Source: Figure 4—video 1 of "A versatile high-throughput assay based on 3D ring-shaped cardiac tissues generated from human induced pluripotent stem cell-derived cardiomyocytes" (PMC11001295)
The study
The authors grow small ring-shaped heart tissues in 96-well plates. Cardiomyocytes derived from human iPSCs (healthy-donor line SKiPSC-31.3) are mixed 3:1 with adult human dermal fibroblasts and form rings around a transparent, deformable PEG gel pillar, whose deformation is used to measure contraction.

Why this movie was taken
Circular heart tissues in another study showed re-entrant electrical waves, so the authors imaged membrane voltage in their own rings. One ring is shown about 15 days after seeding, loaded with FluoVolt (green, brighter when cells depolarise), in Tyrode solution with 1.8 mM calcium at 37 °C, with no drug mentioned. The pillar occupies the centre of the ring. Single panel, resonant confocal, ×20 objective, 256×256 pixels, acquired at 43.96 frames per second (about 23 ms per frame); it is not stated whether the file keeps every frame. No clock or scale bar; the paper gives ring size as about 400 µm.

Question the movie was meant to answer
How does the voltage signal behave over time and around the ring, and how does it relate to any movement of the tissue?

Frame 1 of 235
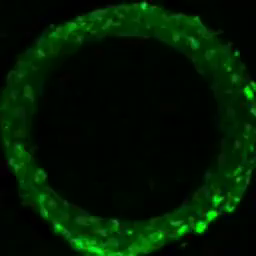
This ring is a small loop of human heart muscle: iPSC-derived cardiomyocytes mixed with dermal fibroblasts, which have compacted around a soft gel pillar that fills the unstained centre. In tissue of this kind, immature cardiomyocytes usually fire on their own. Sodium and calcium currents depolarise the membrane, gap junctions pass the impulse to neighbours, and calcium entry triggers release from the sarcoplasmic reticulum, so shortening follows the voltage upstroke and squeezes the pillar. FluoVolt sits in the plasma membrane and reports the electrical step.

A closed loop could also let an impulse circle and re-excite its own path. The movie tests whether the ring does this or fires as one unit. In other rings of iPSC-derived cardiomyocytes, spontaneous beats spread at about 6 cm/s and circulating waves at about 2 cm/s (PMC7070090). In a 400 µm ring the first would reach the far side in roughly 10 ms, less than half a frame, so it could look simultaneous; the second would need about 30 ms, more than a frame.

The tissue is continuous, with a dim FluoVolt signal all the way round and no single sector standing out as an activation front. It is probably between beats, but one frame cannot establish that, because brightness also depends on dye loading. The intense, rounded bodies along the outer edge are probably heavily stained or damaged cells rather than locally depolarised muscle; whether they change with the rest will test this.

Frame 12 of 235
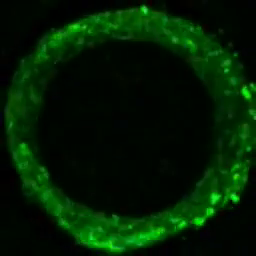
The ring fires and contracts as one unit. The muscle stays electrically quiet through frame 10, which supports the earlier reading that it was between beats. At frame 11 FluoVolt rises by roughly a tenth in every sector of the wall, while the wall has drawn in only about 1%. By frame 12 the signal is about a fifth above rest and the centre has narrowed by about 5%. The cardiomyocytes have probably fired a shared action potential, with calcium release now driving shortening around the loop and squeezing the pillar.

The rise starts in the same frame on all sides, with no quiet sector or travelling front, so it gives no sign of a circulating wave, although a fast wave could cross between frames. Because a little inward movement is already present at frame 11, this beat only suggests that depolarisation comes first. Compaction and tissue shifting through the focal plane could add to the brightening.

The intense bodies on the outer edge are carried inward without clearly brightening, which fits passive, heavily stained cells.

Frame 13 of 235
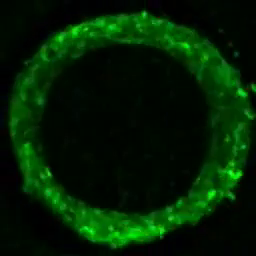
The ring is now in the fast phase of shortening while its membrane probably stays depolarised. In one frame the wall pulls inward on all sides and the open centre loses about 5% of its diameter, so cardiomyocytes around the loop are squeezing the pillar together. Calcium released after the upstroke is probably still driving cross-bridge cycling.

The FluoVolt signal climbs steeply all the way round, to nearly half above its resting level in most of the wall. Voltage alone is unlikely to do this: the dye is credited with about 25% brightening per 100 mV (PMC7322535), and the electrical upstroke of cardiac muscle is usually over within milliseconds. Most of this climb therefore probably comes from the wall thickening and compacting as it shortens, added to a smaller voltage step. No sector recovers ahead of the others, so there is still no sign of a circulating wave.

Several intense bodies on the outer edge fade or change shape as the wall moves, probably because tissue is shifting through the focal plane, so their brightness cannot be read as voltage.

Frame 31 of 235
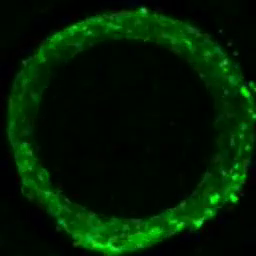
The ring completes its squeeze and is part-way through relaxing. The cardiomyocytes shorten most around frames 16 to 19, when the centre is about 15% narrower than at rest and a tenth narrower than now, then lengthen all round the loop as the pillar springs back. Shortening took only about six frames; relaxation has already taken more than ten, about 300 ms if every frame was kept. Calcium is probably being pumped back into the sarcoplasmic reticulum and extruded, releasing the cross-bridges.

FluoVolt peaks with maximal shortening, more than half above its resting level, and has dropped in most of the wall by frames 28 to 31. A plateau ended by potassium currents would fit, but the brightness follows the width of the ring almost one for one in this beat, so the fall mainly tracks thinning of the wall and cannot time repolarisation. The lower wall is the brightest part at rest too, probably through dye loading or thickness. No depolarised sector moves around the loop, so re-entry gains no support.

The intense outer bodies reappear as the muscle relaxes, supporting the earlier reading that movement, not voltage, changes them.

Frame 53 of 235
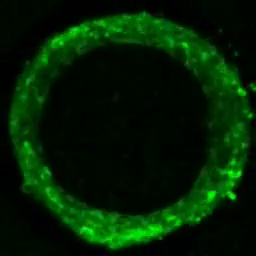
The ring finishes relaxing, rests, then fires a second beat. Its centre widens by another 4 to 5% and FluoVolt fades until about frame 38, so nearly the last third of the relaxation came after frame 31. From there to frame 45 the muscle stays wide and dim all round. A wave circling continuously should keep some sector depolarised, so this shared rest argues against re-entry.

At frame 46 FluoVolt rises by nearly a tenth in every part of the wall while the tissue texture has not yet moved. Shortening begins over frames 47 and 48; the centre has narrowed by about 6% at frame 49 and a tenth at 53. Depolarisation therefore comes first, by about one frame (23 ms if every frame was kept), as expected if calcium entry and release couple voltage to force. The further brightening rises along with shortening, so compaction probably supplies much of it.

The upstrokes lie about 35 frames apart, 0.8 s if every frame was kept, probably spontaneous pacemaking. This squeeze also builds more slowly than the first. Several intense outer bodies fade as the muscle moves, again unlike a voltage response.

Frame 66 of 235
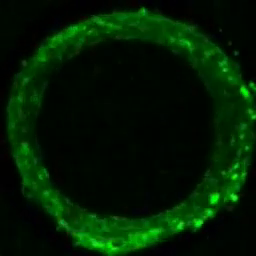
The ring completes its second squeeze and repeats the relaxation sequence of the first beat, but this squeeze is weaker. Its cardiomyocytes hold near-maximal shortening from about frames 54 to 59 with the centre only about 10% narrower than at rest, against 15% in the first beat, then lengthen on all sides from frame 60 onward, letting the pillar spring back. The electrical step that began this beat was not visibly smaller, so the difference probably lies downstream, for example in how much calcium the sarcoplasmic reticulum had to release. Movement through the focal plane could contribute.

FluoVolt stays raised in the wall through frame 59, then falls around the loop by frames 64 to 66. Because the signal falls as the wall widens, these frames cannot separate repolarisation from movement, show which starts first, or give a reliable action-potential duration.

No depolarised sector travels around the ring, so a shared, repeating beat remains the better reading than re-entry. Several intense outer bodies sharpen or brighten while the muscle dims, again pointing to focal shift rather than voltage.

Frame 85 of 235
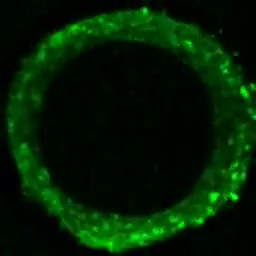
The ring finishes relaxing, rests, and fires a third beat. Its cardiomyocytes lengthen a little further and dim up to about frame 73, then stay wide and quiet all round until about frame 82, as repolarised muscle should between beats.

At frame 83 FluoVolt rises modestly around the loop, by about 6% on average, while the tissue has not moved. At frame 84 the wall starts inward, and by 85 the centre has narrowed by about 6%, with the signal nearly 30% above rest. The first step comes without compaction or focal shift, so it is best read as depolarisation leading shortening by about a frame; the larger brightening that follows is mixed with movement.

This upstroke follows the last by about 37 frames, close to the previous interval. Such regularity, with a shared rest before each beat and no visible front, fits a pacemaker driving well-coupled cells rather than a circulating wave; where the pacemaker sits is unresolved. Several intense outer bodies again fade as the muscle moves.

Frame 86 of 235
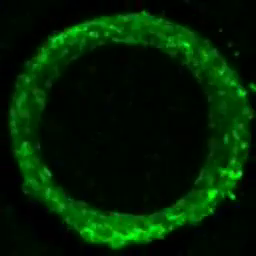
The ring enters the fast shortening phase of its third beat, probably with the membrane still depolarised. Its cardiomyocytes pull the inner and outer edges inward on every side, narrowing the centre by about 4% in one frame, close to the matching step of the first beat. Loose particles just outside the ring stay almost still, so the muscle is contracting rather than the whole field shifting. Calcium released after the upstroke is probably recruiting cross-bridges around the loop and loading the pillar.

FluoVolt climbs further all round the wall in step with this movement, so compaction probably supplies most of the extra brightness over a membrane that is already depolarised. The inner wall on one flank is dimmer than its neighbours in both frames, but its signal rises by at least as large a fraction as theirs. That points to weaker dye loading or greater depth rather than delayed activation. No front advances from it.

Intense bodies near the outer edge change unevenly, some fading while another spreads, again fitting tissue moving through focus.

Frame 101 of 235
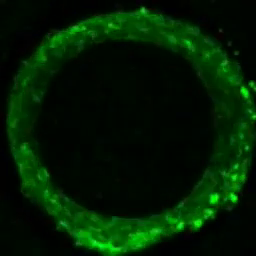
The ring completes its third squeeze and relaxes. The cardiomyocytes hold near-maximal shortening around frames 88 to 91, with the centre about 12% narrower than at rest, begin to lengthen by 93, and by 101 have let the pillar push the centre open by about 8%. This squeeze is stronger than the second but weaker than the first. Calcium clearance is probably releasing cross-bridges more slowly than calcium release engaged them.

FluoVolt falls through the same frames. At frame 96 it is lower than at frame 86 in every part of the wall, but the centre is then also about 1% wider, and allowing for that leaves only a small difference. Repolarisation may therefore have begun while the muscle is still partly shortened, but movement explains most of the fall and the two cannot be separated with confidence here.

The dimming is broadly shared, with no depolarised sector travelling round the loop, so the third beat also looks like synchronous firing rather than re-entry.

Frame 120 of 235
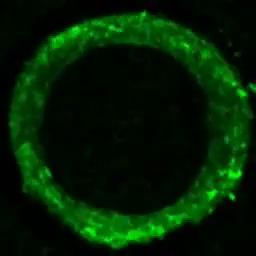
The ring finishes its third relaxation, rests, then fires a fourth beat. Its cardiomyocytes lengthen and dim a little more from frame 101 to about 107, probably as the last cytosolic calcium is cleared and repolarisation ends. The muscle then stays wide and quiet all round through frame 116, with no sector left depolarised to carry a re-entrant wave.

At frame 117 FluoVolt rises by about 7% in the lower two thirds of the ring and not in the upper wall, while the tissue is still motionless; at 118 the whole loop is bright and the wall starts inward. The boundary lies at a similar level on both flanks. A near-synchronous upstroke arriving partway through a frame that is scanned line by line would look like this, though earlier activation of the lower wall is possible. Either way depolarisation leads shortening by about a frame, and the centre then narrows by a tenth by frame 120.

The onset comes about 34 frames after the last, near 0.8 s if every frame was kept, consistent with a fairly steady pacemaker. The dimmer inner flank brightens in step with its neighbours, so its cells probably share the action potential despite a weak baseline. The outer bodies below it fade or smear, again consistent with movement through focus.

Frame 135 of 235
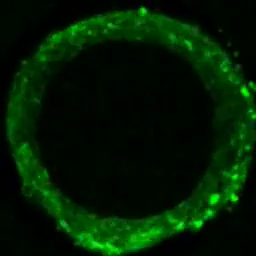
The ring completes its fourth squeeze, then relaxes as in earlier beats. Most of the shortening was already done by frame 120: the centre narrows only a few per cent more, stays near its smallest from about frames 122 to 125, then reopens, widening by about 4% between frames 130 and 133. Cross-bridge force probably outlasts the upstroke until calcium is cleared, letting the stretched tissue and squeezed pillar recoil.

At frame 130 the ring is about as narrow as at frame 120, and the FluoVolt signal is no lower. At matched size the wall is therefore as bright early in relaxation as it was during shortening, which fits a membrane still on its plateau some 0.3 s after the upstroke if every frame was kept. By frame 135 the dimming is broad, including the weak inner flank, and no depolarised sector travels onward; wall thinning and repolarisation probably both contribute. Several outer bodies sharpen as the wall widens, again tracking movement rather than voltage.

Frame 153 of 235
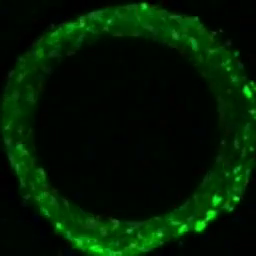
The ring finishes its fourth relaxation, rests, and begins to depolarise again. Its cardiomyocytes lengthen until about frame 141, opening the centre by about 4%, while the FluoVolt signal fades further around the loop. The last cytosolic calcium is probably being cleared as the pillar recoils. The muscle then stays wide and dim on all sides through frame 151, another shared rest that leaves no depolarised sector to sustain re-entry.

At frame 152 the diffuse signal rises by several per cent in the lowest part of the ring only, and at 153 it is up by about 8% all the way round, while the tissue has still not measurably moved. This is almost certainly the fifth upstroke, about 35 frames after the last, showing voltage rising before shortening without help from compaction or focal shift. The boundary at frame 152 lies lower than at frame 117 but again at a similar level on both flanks, as expected if a nearly simultaneous upstroke catches the line-by-line scan at a different moment. Earlier activation of the lower wall remains possible.

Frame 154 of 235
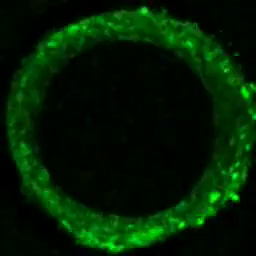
The ring contracts, confirming that the rise seen over frames 152 and 153 began a fifth action potential. In one frame its cardiomyocytes pull the inner and outer edges inward on every side, narrowing the centre by about 5%. FluoVolt climbs all round the wall as it moves, so compaction now adds to the brightening. Because the first rise came while the tissue was motionless, this beat supports voltage leading shortening by between one and two frames, roughly 25 to 45 ms if every frame was kept. That leaves time for calcium entry, release from the sarcoplasmic reticulum and cross-bridge attachment.

The first four intervals between upstrokes are about 35, 37, 34 and 35 frames, so the pacemaker varies slightly from beat to beat without a clear trend.

The weak inner flank stays dimmer than its neighbours but brightens by a similar fraction in the same frame and moves with the rest, and no front travels from it. Neighbouring outer bodies fade and brighten in opposite directions, again fitting focal shift.

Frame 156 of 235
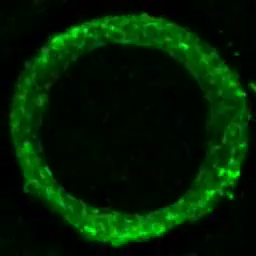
The ring keeps squeezing, probably early in the plateau of its fifth action potential. Its cardiomyocytes draw the wall inward on every side and narrow the centre by about another 5%, but over two frames rather than one, so shortening may be past its fastest phase. Calcium is probably still engaging cross-bridges, while the compressed pillar resists more as it deforms.

FluoVolt brightens further around the loop in step with the narrowing. The electrical upstroke was under way three to four frames earlier, so this late gain is more likely compaction or focal shift than further depolarisation. The weak inner flank gains at least as large a fraction as its neighbours over the same frames, which supports its cells sharing the depolarisation and gives no sign of slower activation. No front spreads from it.

One intense body beside that flank stays almost still as the muscle pulls away, so it is probably loosely attached material; nearby bodies merge or fade as they move through focus.

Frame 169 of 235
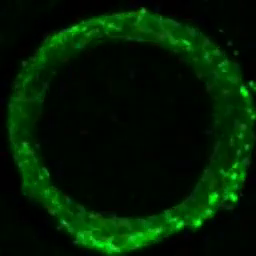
The ring completes its fifth squeeze, then repolarises and relaxes. Its cardiomyocytes shorten only slightly beyond frame 156 and hold the centre near its smallest around frames 157 to 161, about 13% narrower than at rest, confirming that the fastest shortening was over. They lengthen clearly from about frame 163, and by 169 the centre has reopened by about 8% from its smallest. Cytosolic calcium is probably falling, so cross-bridges detach and the pillar recoils.

FluoVolt stays raised through about frame 165, then fades around the loop, including the weak inner flank. Its time above half-height, about 0.33 s if every frame was kept, is the same as that of the shortening itself, so it measures the contraction at least as much as the action potential. Lengthening and dimming overlap, so these frames do not show which comes first. No depolarised sector persists or travels.

The outer bodies sharpen while the nearby muscle dims, again tracking movement through focus rather than voltage.

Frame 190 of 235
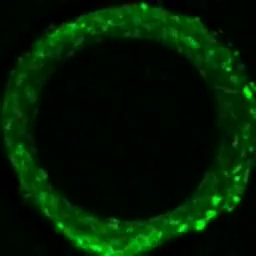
The ring finishes its fifth relaxation, rests, and then begins a sixth action potential before it shortens. Its cardiomyocytes lengthen until about frame 177, opening the centre by roughly another 6% as FluoVolt fades, probably while residual calcium is cleared and the pillar recoils. From then to frame 188 the muscle stays wide and dim all round, again leaving no depolarised sector to sustain re-entry.

At frame 189 the diffuse signal rises by about a tenth in all but the uppermost wall, and by frame 190 it is up by about 15% around the whole loop, including the weak inner flank, yet the tissue has barely moved. Compaction or focal shift therefore explains the rise poorly, and this repeats the voltage lead of the previous beats. The boundary at frame 189 lies higher than at frame 152, and at roughly the same level on the two flanks. A wave creeping round from one side should light one flank well before the other; a nearly simultaneous upstroke caught partway through a line-by-line scan fits better.

This upstroke follows the last by about 36 to 37 frames, within the spread of the earlier intervals.

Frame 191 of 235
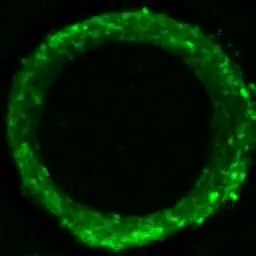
The ring contracts, confirming that the diffuse FluoVolt rise at frames 189 and 190 began a sixth action potential. In one frame its cardiomyocytes pull the inner and outer edges inward on every side and narrow the centre by about 5%, while loose particles just outside stay almost still. As in the fifth beat, depolarisation leads clear shortening by one to two frames (roughly 25 to 45 ms if every frame was kept), as expected if calcium entry and release must first engage the cross-bridges.

FluoVolt climbs again all round, in the lower wall at least as much as the upper, but compaction now adds brightness, so this says little more about activation order. The weak inner flank brightens and moves with the rest.

The onsets at frames 11 and 189 span five cycles, averaging near 36 frames, or about 74 beats per minute at full frame rate. This fits a fairly steady pacemaker. Two intense outer bodies shrink or fade as the muscle moves, again unlike depolarisation.

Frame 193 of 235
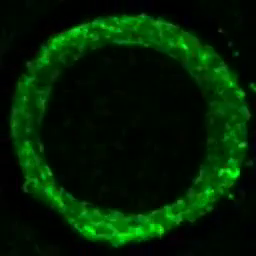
The ring keeps squeezing, probably early in the plateau of its sixth action potential. Its cardiomyocytes draw the wall inward all round and narrow the centre by about another 5% over two frames, roughly half the rate of the step before. The fifth beat slowed at the same stage, probably because the deforming pillar resists more as cross-bridge recruitment nears its limit.

FluoVolt strengthens around the whole loop as the wall compacts, reaching half or more above its resting level in most sectors. That exceeds what the dye should give for an action potential (about 25% per 100 mV, PMC7322535), so movement probably accounts for most of it. The weak inner flank is among the sectors that brighten most in proportion, and it began to rise with its neighbours at frame 189, so delayed activation there is unlikely; its low baseline more probably reflects dye loading, depth or cell content.

An intense body at the outer edge stays nearly still as the muscle retreats, so it is probably only loosely attached.

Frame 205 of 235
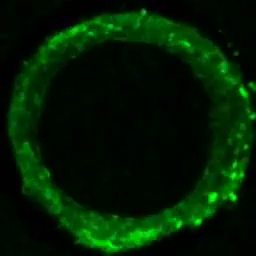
The ring completes its sixth squeeze, then relaxes. Its cardiomyocytes shorten only slightly beyond frame 193, hold the centre near its smallest from about frames 194 to 198, about 13% narrower than at rest, and lengthen clearly between 201 and 205, leaving it nearly 6% wider than at 193. Calcium is probably being cleared, so cross-bridges release the pillar.

FluoVolt stays raised at frames 195 to 202, then fades through most of the wall by 205. The slight dimming of the upper wall at frame 201 comes with a centre that is already about 2% wider than at 193, so it does not show repolarisation preceding relaxation. At similar ring size, frame 202 is as bright as frame 192, which fits a membrane still largely depolarised about 0.3 s after the upstroke at full frame rate.

The weak inner flank dims with its neighbours, and no depolarised sector travels onward. A rounded body in the lower flank brightens while nearby muscle dims, again unlike a voltage response.

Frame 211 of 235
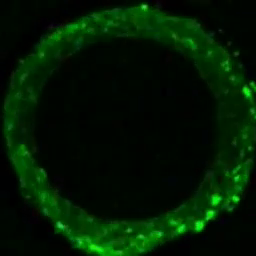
The ring continues its sixth relaxation, and its membrane is probably completing repolarisation. The cardiomyocytes lengthen on every side and the centre opens by about 6% over six frames, about 140 ms at full frame rate. This gradual recoil contrasts with the similar narrowing that took a single frame at frame 191. Calcium pumping and extrusion are probably letting the remaining cross-bridges detach, while the pillar pushes the wall outward.

FluoVolt fades progressively around the loop, with no depolarised sector left travelling, so this beat too gives re-entry no support. By frame 211 most of the wall is within a few per cent of its resting brightness although the centre is still about 1% narrower than at rest. During the upstroke at frame 190, with the centre only slightly narrower than this, the signal stood about 15% above rest. The membrane has therefore probably repolarised before the last of the relaxation, even though wall thinning accounts for much of the fall.

Rounded bodies in the lower flank sharpen and brighten while neighbouring muscle dims, again showing tissue moving through focus.

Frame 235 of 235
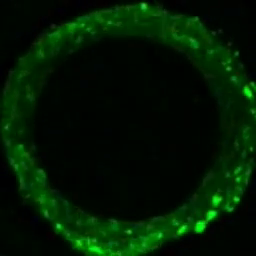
The ring finishes its sixth relaxation and then stays at rest unusually long. Its cardiomyocytes lengthen slightly more by about frame 215, as FluoVolt dims to its resting level. The wall then stays wide on every side, and the signal stays flat in every sector, upper wall included, through frame 235. No depolarised sector remains to sustain re-entry.

At the earlier 34 to 37 frame intervals, a seventh upstroke was due near frames 223 to 226. None has come by 235, about 46 frames (1.05 s if every frame was kept) after the sixth onset. The pacemaker is therefore less steady than the six beats suggested. Its diastolic depolarisation has probably slowed for one cycle, or an impulse failed to spread from it, though uneven frame sampling is possible.

The intense outer bodies stay bright and nearly still while the muscle rests, supporting movement as the main cause of their earlier changes.

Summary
The ring works as one small, self-firing heart muscle. Its cardiomyocytes depolarise together, probably coupled through gap junctions, and calcium entry and release probably then drive the shortening that squeezes the gel pillar. Times below assume every frame was kept.

The ring fired six times, with FluoVolt first rising near frames 11, 46, 83, 117, 152 and 189 (about 0.25 to 4.3 s). Intervals were about 34 to 37 frames, 0.8 s, or roughly 74 beats per minute. In each beat the signal stepped up by roughly a tenth or a little less, the whole wall then pulled inward over about six to ten frames, held near-maximal shortening briefly, and relaxed over about twenty as calcium was probably cleared. Peak narrowing of the centre was about 15% in the first beat, 10% in the second and 12 to 13% in the rest. Between beats all sectors rested, wide and dim. After the sixth beat no upstroke came by frame 235 (5.3 s).

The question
Over time the answer is clear: FluoVolt rises and falls with each of six beats, separated by rests. Around the ring every sector rises within about one frame. In beats four to six the lower part rose in one frame and the rest in the next, with the boundary at a similar level on both flanks but at a different level in each beat. That fits a nearly simultaneous upstroke caught by a line-by-line scan, although a fast wave from the lower wall is not excluded. Shared rests (frames 38–45, 107–116, 141–151, 177–188) argue strongly against sustained re-entry. In larger iPSC-derived rings, re-entrant waves ran at about 2 cm/s and 2.4 to 3.3 beats per second without long rests (PMC7070090). At that speed one lap of a 400 µm ring would take about 60 ms, probably too short for the cells to recover. The pacemaker site and conduction direction remain unresolved.

Voltage precedes movement. In beats two to six the first FluoVolt step came while the tissue was motionless, and clear shortening followed one to two frames later (roughly 25 to 45 ms), more gradually in the second beat. After that step most of the brightening tracks shortening and exceeds what the dye should give for voltage, so compaction or focal shift probably dominates and the action-potential duration cannot be read directly. Late in relaxation the wall is dimmer than at the same ring size during shortening in beats two to six, which suggests repolarisation before relaxation is complete.

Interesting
1. The ring delayed its seventh beat. Slower diastolic depolarisation, intermittent pacemaker capture or uneven frame sampling could explain this. I am sure of the pause in the file, but unsure of its cause. Minutes-long recordings with timestamps, with and without the pacemaker-current blocker ivabradine, would test it.

2. The second squeeze was weaker and slower than the others although its first voltage step was not visibly smaller. A strong first beat may have left less calcium to release, or the tissue may have moved differently through focus. The size difference is clear, its cause is not. Calcium imaging with force measurement, pacing at set intervals after a pause, would separate these.

3. The boundary in the onset frames turns the scan into a clock: the two flanks seem to fire within a few milliseconds of each other. I am fairly confident of the boundary and less of the timing, because scan direction is not stated. Kilohertz voltage imaging with contraction blocked by blebbistatin, then point pacing from different sites, would map conduction and give a true action-potential duration.

